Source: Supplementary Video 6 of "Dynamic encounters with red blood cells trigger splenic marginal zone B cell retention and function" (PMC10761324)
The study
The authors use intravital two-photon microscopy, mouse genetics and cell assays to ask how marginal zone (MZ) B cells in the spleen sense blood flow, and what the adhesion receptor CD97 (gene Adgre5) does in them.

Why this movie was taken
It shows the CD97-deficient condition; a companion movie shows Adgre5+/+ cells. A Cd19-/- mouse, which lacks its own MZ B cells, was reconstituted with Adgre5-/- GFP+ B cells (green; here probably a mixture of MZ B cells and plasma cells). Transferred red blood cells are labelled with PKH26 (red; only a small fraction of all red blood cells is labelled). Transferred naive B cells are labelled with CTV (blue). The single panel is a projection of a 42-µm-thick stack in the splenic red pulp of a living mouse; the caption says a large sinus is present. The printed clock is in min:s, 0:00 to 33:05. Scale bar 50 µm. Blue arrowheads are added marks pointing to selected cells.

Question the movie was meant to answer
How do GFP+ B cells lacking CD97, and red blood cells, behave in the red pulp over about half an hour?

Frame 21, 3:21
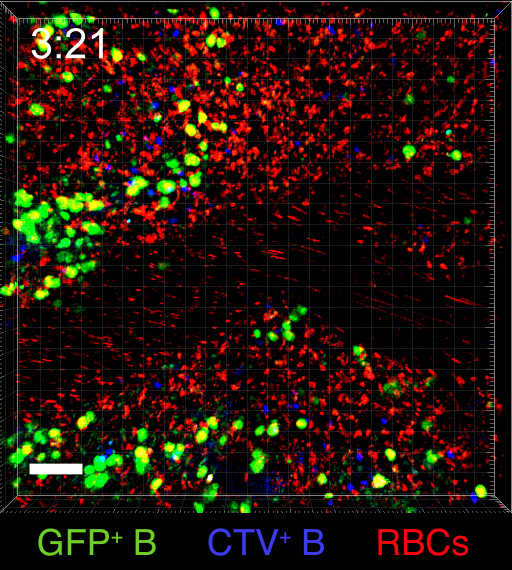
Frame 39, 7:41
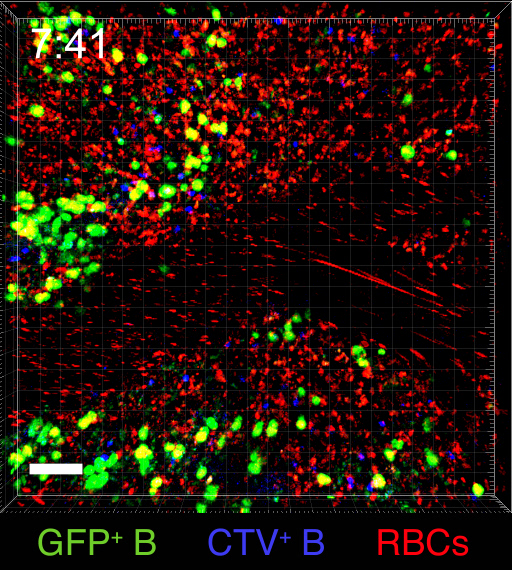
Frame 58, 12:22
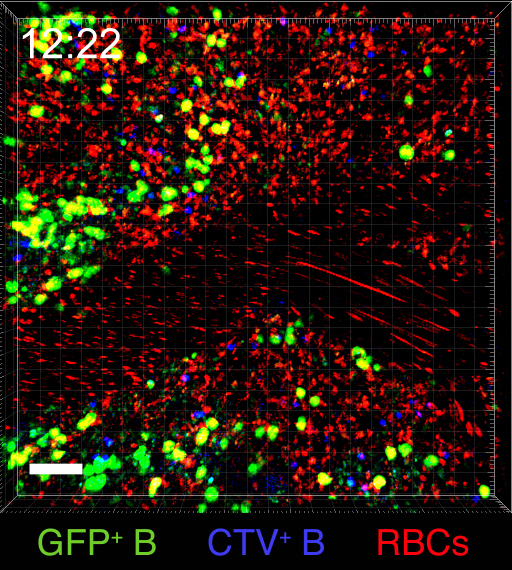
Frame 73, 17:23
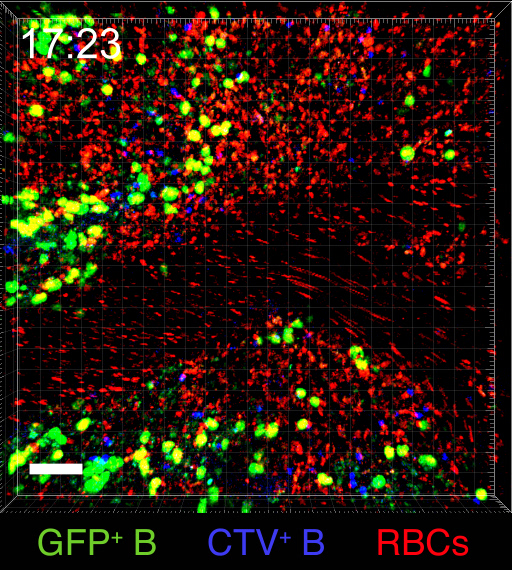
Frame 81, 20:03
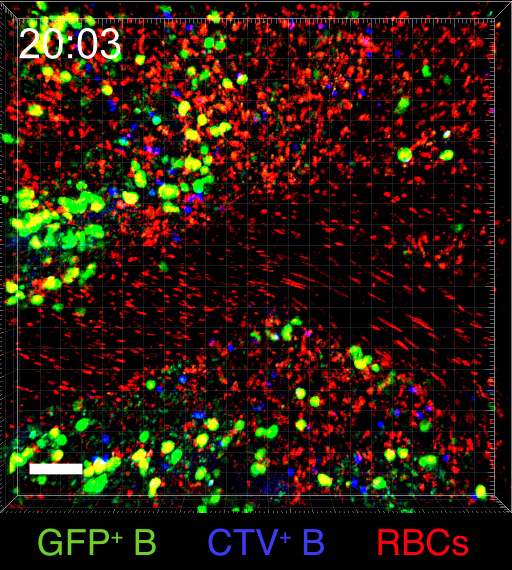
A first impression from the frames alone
A CD97-null cell crawls along the sinus edge in the direction it is later swept, apparently downstream. The frames show a small GFP+ cell reaching the border at 7:21, moving to and past the anchored pair by 11:42, then missing at 12:02 when GFP+ marks lie further along the same line. The 0:20 departure also appeared to go that way. If both marks show flow, the crawl was downstream. Earlier in vitro work reports that MZ B cells can crawl against flow on ICAM-1. A downstream crawl before release could mean a different cell type, or flow guidance lost without CD97. Cell identity across the release and flow direction are both inferred.

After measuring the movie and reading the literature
A B cell creeps along a vessel edge, then leaves
In a mouse spleen, one small green B cell lacking CD97 crept about 42 micrometres along the edge of a blood sinus and then vanished, probably carried off in the same direction; normal cells of this kind can already move with the flow in a dish, so one cell says nothing about CD97.

What is untested comes first. Nothing here fixes the sign of blood flow independently, the cell's type, its ligand, or any role for CD97; the comparison with wild-type crawl direction could not be made.

The crawl itself is real, in one cell. At 7:21 a small bright GFP+ cell sits right of a stationary GFP+ pair. Over 4:21 it reaches the pair, passes over its upper end and comes free on the left at 11:42: 42 um net, 9.6 um/min, 9 of 13 steps leftward. Neighbours hardly move. A dim object below the pair coexists with the mover, so identities were not swapped. A link back to 5:41 is not used.

At 12:02 the cell is gone and three green marks lie further left, one stretched; others follow down the left flank, then none. At the 0:20 departure a cell likewise appears 71 um to the left one time point later. So 2 of 2 departures go left, at 3.6-6.8 um/s if the links hold, far above crawling. In the left band, leaving aside a flickering persistent cluster, one-time-point objects appear only after these departures (3 time points of 100), with none in the right band then (post hoc). Departing cells were probably carried leftward, and the crawl was probably downstream (about 0.7).

Against this, red-cell streaks are tilted by scanning and would imply rightward flow if the display is scanned top-down. I found no statement of scan orientation. Three marks for one lost cell is also unexplained.

The CD97 inference does not follow. Wild-type MZ B cells go upstream on ICAM-1 but down flow at higher VCAM-1, the main red-pulp ligand (PMC5741619); the first reader quoted only the first half. That match is imperfect: on VCAM-1 alone only about 35% moved more than 10 um. An undirected cell on a wall has about two choices, so chance is enough. Integrin levels are unchanged without CD97. Of two other movies opened, only wild-type Video 5 has a sinus; its tip cell stays. Both automatic trackers missed the known mover and give no negative. The cell is small for a plasma cell (2nd percentile) but unmarked.

The source caption already says cells sometimes kept migrating in sinuses before being caught in flow, and plots leaving cells, P = 0.07. What remains is the probable direction of one cell. Scan orientation, and many edge cells of both genotypes, would decide it.

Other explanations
1. Cause, given downstream: undirected crawling along a wall, which offers about two directions (about 0.5). For: n = 1; wild-type MZ B cells migrate in all directions without strong flow. Wall shear not measured. 
2. Wild-type-like movement on VCAM-1, unrelated to CD97 (about 0.4). For: wild-type cells adhere or go down flow on VCAM-1, the main red-pulp ligand; a4, b1, aL, b2 levels unchanged in Adgre5-/-. Against: on VCAM-1 alone only about 35% of MZ B cells moved >10 um, and upstream movement persists until VCAM-1 reaches about 75% of the coat, so a 42 um run is not typical. 
3. Flow guidance lost without CD97 (about 0.04): no wild-type baseline. 
4. Flow rightward, marks unrelated, crawl upstream (about 0.2): allowed by the streaks; needs two coincidences. 
5. Plasma cell or other B-lineage cell (about 0.15-0.2): 41 px area is at the 2nd percentile of 45 isolated GFP objects, median 93; no marker. 
6. Drift, splice or identity swap (below 0.05): checks.

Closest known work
Nearest: PMC10761324 (source, opened): describes migration in sinuses before being caught in flow; no direction given. 
PMC5741619 (opened, passages): wild-type MZ B cells go up flow on ICAM-1, and down flow at higher amounts of VCAM-1; VCAM-1 mainly red pulp; blocking LFA-1 displaces cells to red pulp. Same: movement with flow. Differs: flow chamber, unfixed ligand here, CD97 not tested. The first reader cited only the ICAM-1 half. 
PMC6527389 (abstract only): CD4 T cells upstream on ICAM-1, downstream on VCAM-1 alone. PMC10651737 (abstract only): upstream-migration review. PMC7237890 (abstract only): T cells in spleen latch on to perivascular stroma. 
Left as new: only the probable direction of one cell in a live sinus.

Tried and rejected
Flow sign from red-cell streak tilt: ambiguous without scan orientation, and rightward if scanned top-down as displayed. Automatic edge tracking in both movies, two versions: neither listed the visible mover, so failed the positive control; their listed displacements and silences are not used. Link 5:41 to 7:21: rejected. Dim object as alternative path: rejected. Video 5 tip cell: brightens in place, as if entering the stack, and stays; no direction. Video 4: a follicle, tracks in rotated views, no sinus to score. The mirror test was post hoc and its bands were drawn by hand.

